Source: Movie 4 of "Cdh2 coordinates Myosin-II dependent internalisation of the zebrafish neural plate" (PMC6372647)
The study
The authors use live confocal imaging, mutants and inhibitors in zebrafish embryos to ask how cells of the hindbrain neural plate move from the surface into the tissue, and what adhesion and actomyosin proteins do in it.

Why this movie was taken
It is one of a set measuring the dorsal surfaces of neural plate cells. Wild-type embryo, lateral zone (label "wt lateral np"; np, neural plate), seen from dorsal. This is not raw fluorescence: membrane-labelled cells were imaged in z-slices just below the covering enveloping layer and segmented automatically. Each patch is one cell's dorsal surface profile; grey level codes its area within this movie (darker smaller, lighter larger), with pale boundaries. A profile cannot always be followed from frame to frame. The red arrow points towards the medial zone; the green line at the right edge is not explained. Single panel, 15 frames, stated as every 5 min, about 11 to 12 hours post fertilisation. No scale bar or clock.

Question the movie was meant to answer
What happens, if anything, to the size and shape of the dorsal surfaces of lateral cells over this period?

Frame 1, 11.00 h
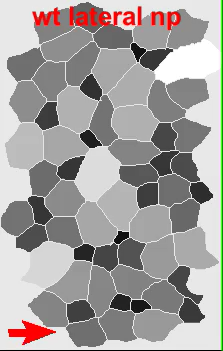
The lateral hindbrain neural plate is a sheet of neural progenitors lying just beneath the enveloping layer, and we are looking at the dorsal faces of its cells. In zebrafish the plate does not simply roll up like a classical epithelium: cells converge towards the midline and move inward there, building a solid neural keel that later opens a lumen. Cadherin adhesion couples neighbouring cells, and cortical actomyosin can pull on those contacts to shrink a cell's exposed surface. The experiment asks whether lateral cells, still away from the midline, shrink, enlarge or reshape their dorsal surfaces.

At the start the cells form a closely packed mosaic of mostly convex polygons, with surface areas that vary widely. Small profiles sit singly or in little groups among much larger ones, including clusters towards the medial side, so no uniform sheet-wide constriction is evident. Some cells are elongated, but without one obvious shared axis. A small profile could be a constricting cell, one withdrawing from or arriving at the surface, or a cell that only grazes this optical slice; some of the largest may be rounding up for division, or be merged by the segmentation. One time point cannot separate these, so this is the baseline.

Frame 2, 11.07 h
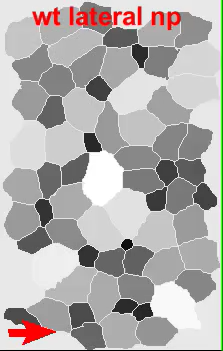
Over these five minutes the lateral plate cells mostly keep their neighbours and their polygonal packing, while small surface changes go in both directions. Several small faces enlarge, including one in the medial group and one near the anterior or posterior end of the field. A tiny face wedged among much larger cells becomes smaller and rounder, as would happen if its cortex were contracting or the cell were leaving this slice. So there is no sheet-wide constriction; neighbours probably differ in actomyosin tension, though one interval cannot exclude fluctuation.

The mosaic shifts slightly towards the midline, consistent with convergence, though embryo drift could do the same. The general lightening is not growth: the large central cell turns white without its outline expanding, so the grey scale seems to vary between frames. The new large patch near the medial edge replaces roughly two profiles, so merged segmentation is likelier than one cell swelling.

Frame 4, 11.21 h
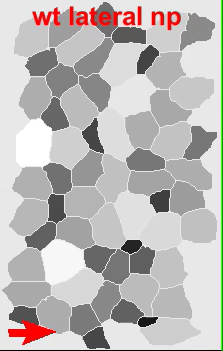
The lateral progenitors are remodelling their dorsal faces asynchronously, and most of the clearly small ones are expanding. The tiny wedged face widens over the first five minutes and stays wider, so its earlier shrinkage was reversible or a slicing effect, not a committed withdrawal. Several other small faces also enlarge over both intervals, and some stretch or become wedge-shaped. Against this trend, in a small adjacent pair one cell grows while the other narrows to a sliver. The large central cell also narrows, mostly in the second interval, as its lateral neighbour widens. Such exchange would fit unequal cortical tension across shared junctions, though tilting or depth changes could contribute.

One small medial cell, about half the typical size, disappears in the second interval after enlarging slightly in the first. The two cells flanking it spread over its place in similar shares and now meet. A single lost border would hand the whole area to one neighbour, so the cell may have dropped below this slice, but a loss this abrupt, without prior narrowing, does not show constriction. The earlier large medial patch gives way to one profile about two-thirds as large, which favours a merge. The mosaic again shifts medially, so convergence remains possible.

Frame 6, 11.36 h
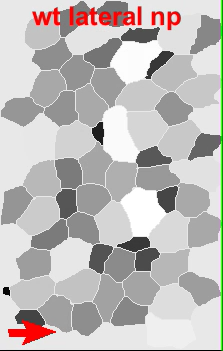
The lateral progenitors keep remodelling cell by cell, and small faces now clearly follow different fates, so the earlier trend towards expansion is not general. One wedge-shaped cell shrinks over both intervals to less than half its area while its large medial neighbour broadens modestly. Another small cell, nearer one end of the field, loses about a fifth of its face in the first interval and then only stretches into an oblique sliver without losing more, beside a large lateral neighbour that ends slightly larger. Only the wedge-shaped cell therefore shrinks persistently, which probably reflects actomyosin shortening its junctions; squeezing by neighbours or sinking out of the slice remains possible.

Meanwhile, the tiny wedged cell noted earlier stretches wider, mostly in the second interval, as two small cells beside it become smaller. Several small cells farther lateral also enlarge. The small medial cell lost by 11.21 h stays absent, with its two former neighbours still in contact. Most cells keep their neighbours while the mosaic shifts medially at a similar pace in both intervals, so convergence or drift accompanies these changes. The tiny profile lost at the field's end cannot be called internalisation, because segmentation there is incomplete.

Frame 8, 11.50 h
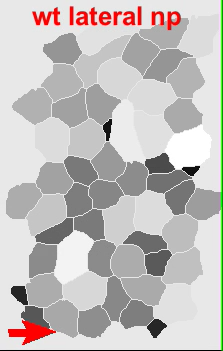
Small lateral progenitors mostly re-expand while some of the largest neighbouring faces contract, so dorsal area is being redistributed between cells rather than lost across the plate. The oblique sliver more than doubles in area in the first five minutes and stays wide, while its large lateral neighbour shrinks over both intervals. Their combined area changes by only a few per cent, as expected if their shared junction moves. The sliver's narrowing was therefore reversible, not a committed withdrawal. The wedged cell likewise keeps broadening, mostly before the large cell beside it shrinks, and the two small cells near it recover, one strongly.

The exception is the wedge-shaped remnant. It loses about a third of its area in the first interval, then becomes thinner and longer against its large elongated neighbour without losing more. It remains the best candidate for a cell leaving the surface, though it has not disappeared.

Probably, cortical actomyosin tension rises and relaxes out of phase between neighbours; tilt or depth changes could mimic this. The mosaic again shifts medially, about twice as far in the second interval as in the first. Profiles lost or gained at the field's margins are probably segmentation changes.

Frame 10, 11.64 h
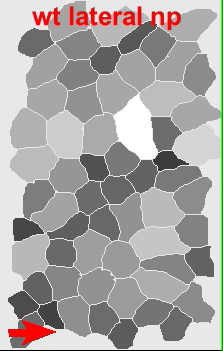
One lateral progenitor's dorsal face dwindles until it is no longer outlined. The thin sliver beside the large elongated cell shrinks to a tiny remnant in the first five minutes and is missing in the next, so its former neighbours now meet directly. The loss ends about 25 minutes of net shrinkage, which would fit actomyosin shortening the junctions until the cell detaches or sinks. Internalisation is only a possibility after one missing frame: a face this small can slip below the slice or be missed by segmentation.

The elongated neighbour broadens in the second interval, but far more than the sliver's last area could supply. Its gain comes mainly from the cell on its medial side, which contracts over both intervals to little more than half its former size. A small cell at the lateral margin instead expands steadily.

Elsewhere, the large pale lateral cell loses about a fifth of its face in the first interval. Two places medial to it, a rounded face of typical size vanishes in the same step and four neighbours cover its place; sinking below the slice and shuffled identities both remain possible. The general darkening is grey-scale adjustment, not plate-wide constriction.

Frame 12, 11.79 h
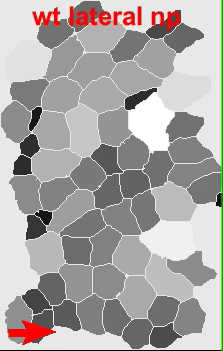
A small neural plate cell now regains dorsal surface beside the largest face in the field. A tiny profile appears at that face's lateral edge in the first five minutes, then lengthens into a wedge of about twice the area in the second. It emerges between the same three neighbours where a sliver was lost five minutes before, so it is most simply the same cell, whose face had become too small or too deep to be outlined for one frame. That withdrawal was then incomplete and reversible; a different cell inserting at the same corner is less likely. The large face rounds and then becomes angular without changing area, so a division is not evident.

The small dark cell by the large cell's medial end seems to double in area and stay broad, although a missing pale neighbour makes that match uncertain. At the lateral margin, one small profile becomes two, and the medial one then shrinks; a previously missed border or division could explain the split.

Another tiny face lasts only one frame before a large pale patch covers its place, so a segmentation merge is likelier than internalisation. Small faces thus still grow and shrink as the mosaic shifts medially.

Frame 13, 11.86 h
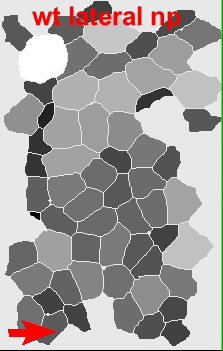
One fairly large lateral progenitor may now have divided: near the medial side, a broad face is replaced by two similar faces meeting along an oblique border, together filling slightly more than its former outline. Halving of the surface fits cytokinesis, and progenitors elsewhere round up before dividing. The parent face was among the roundest in the field over the preceding frames, though not enlarged. A border missed until now would look similar. A large face nearby also gives way to one small and one large profile; that unequal split is less convincing as division.

The wedge cell persists, stretched into a crescent against its huge neighbour, supporting a real cell at the surface. The neighbour's own profile is unsegmented, so it cannot be called internalised; nor can cells missing at the medial margin.

At the lateral margin, one broad profile now covers the medial member of the small pair, part of its partner and the retracted tail of the elongated cell, leaving a tiny fragment beside an unsegmented gap. Lost borders explain this better than one cell swelling as the other shrinks. Several small lateral faces, lined up along the length of the plate, widen slightly, while some larger faces narrow as the mosaic moves medially.

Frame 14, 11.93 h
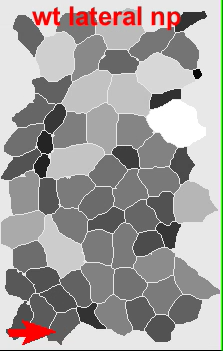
The plate cells keep exchanging surface area, with no convincing departure from the surface. The tiny lateral remnant is no longer outlined, and the large cell beside it enlarges, sending a pointed tip into that spot. Contraction followed by neighbour spreading would fit, but the remnant lay at an incomplete edge of the segmentation, so a lost border is likelier.

The two proposed daughters diverge: one contracts a little while the other broadens by about two-thirds. This neither proves nor excludes division; if they are sisters, their surfaces are already regulated separately. Newly outlined cells now flank the lateral row of small faces on its outer side, so the row lies within the sheet and is not simply cut-off profiles at its edge. Within it, two faces narrow by about a third while two others widen, so the row does not constrict as a unit.

The huge medial cell is outlined again, so its absence was indeed a segmentation gap. The wedge cell beside it persists and straightens from its crescent. The huge lateral cell narrows by about a fifth; its strong darkening mainly reflects rescaling. The mosaic shifts medially again, and newly outlined marginal cells are not evidence of insertion.

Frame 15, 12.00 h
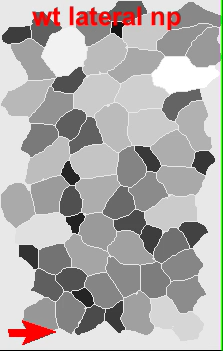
The lateral progenitors still trade surface area cell by cell, and a small face is back where the lateral remnant vanished, at the former pointed tip of the large cell, so that border had probably been missed.

Near the medial edge, the wedge cell broadens into a bean shape, nearly doubling in area, while its huge neighbour becomes much narrower. That fits tension rising in one cortex as the other relaxes, but the huge cell's medial border is at the edge of the segmentation and may be cut off. A small cell in the lateral row loses its outline as a larger profile covers its place, more likely a merge than internalisation. Several other cells narrow, and the general lightening is rescaling. The mosaic jumps medially by about two-thirds of a cell width, twice any earlier step; drift or a longer gap between images would explain this better than faster convergence, and makes matches here less certain.

Over the hour, lateral cells showed no sheet-wide constriction or lasting common elongation. The typical face kept its size, and small faces fluctuated, mostly reversibly. Even the cell that narrowed steadily until it was lost from view apparently returned: the bean-shaped face now lies at that place in the mosaic.

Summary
The lateral neural plate is a sheet of progenitors beneath the enveloping layer. Each cell's dorsal face is probably set by cortical actomyosin pulling on cadherin-coupled junctions, so one cell's contraction is taken up by its neighbours. Neither protein is visible here.

At 11.00 h small faces were already scattered among much larger ones. To 11.21 h most small faces expanded, including a tiny wedged one that had briefly shrunk. From 11.36 to 11.50 h an oblique sliver re-widened as its large neighbour contracted, their combined area staying nearly constant. One wedge-shaped cell narrowed for about 25 minutes and was not outlined at 11.64 h, but a tiny face reappeared between the same three neighbours one frame later and grew into a bean shape of about three-quarters typical size by 12.00 h. It was most simply the same cell, so its withdrawal was not completed. Two other faces, one half-sized (11.21 h) and one of typical size (11.57 h), vanished abruptly without narrowing first; neither is a clear internalisation. One fairly large, rounded face was replaced by two similar ones at 11.86 h, possibly a division.

The mosaic moved medially by about three cell widths, nearly as a rigid sheet. This is consistent with convergence, but drift may contribute, and the last step was a jump twice any earlier one. Late frames therefore sample partly different cells.

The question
Lateral cells show no sustained, shared reduction in dorsal surface. The median face is almost the same at the end as at the start, and clearly small faces fall from about one in six at 11.00 h to none at 11.64 h, then reach one in ten. Areas remain very mixed, and individual faces shrink and expand asynchronously, mostly reversibly. Shapes shift among polygons, wedges and slivers without a lasting common elongation or axis. Compare 11.00, 11.21, 11.64 and 12.00 h.

The companion medial movie shows what shared constriction looks like: over the same hour its median face falls by more than a third, and the proportion of small faces rises from about 12 to 43 per cent. The contrast fits later work placing most internalisation within 20 µm of the midline (PMC12509490). Each movie shows one embryo. Individual lateral fates stay uncertain, because tracking breaks, borders merge or drop out, and the grey scale changes between frames.

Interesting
First, narrow faces re-expand, notably the oblique sliver (11.36 to 11.50 h) and the wedge that was lost and returned (11.57 to 12.00 h). Lateral constriction may lack a ratchet that holds each gain. Known surface pulses in this plate last 2 to 3 minutes and change area by 5 to 10 per cent (PMC12509490); five-minute frames cannot follow them, and these swings are slower and several times larger. Confidence is moderate, since tilt and slice depth could mimic them. Imaging myosin and membrane in three dimensions, every few seconds for an hour, would test whether many pulses add up to such swings and what makes shrinkage persist near the midline.

Second, from 11.79 h small faces form a row along the length of the plate on its lateral side, and a looser row remains at 12.00 h. At 11.93 h larger cells flank it on both sides, so it is not only an edge artefact. It could reflect shared junctional tension or a boundary with another cell population, although its members narrow and widen independently. Confidence is low to moderate. Laser cuts along and across it, plus neural crest or plate-border reporters, could separate these.

Third, some small faces sit against exceptionally large ones, and the huge lateral face is the roundest large one in the field at 11.86 h, yet undivided at 12.00 h. Mitotic rounding might deform neighbours. Confidence is low; a merge or cell-type difference is possible. A histone label and blocking mitosis would test it.

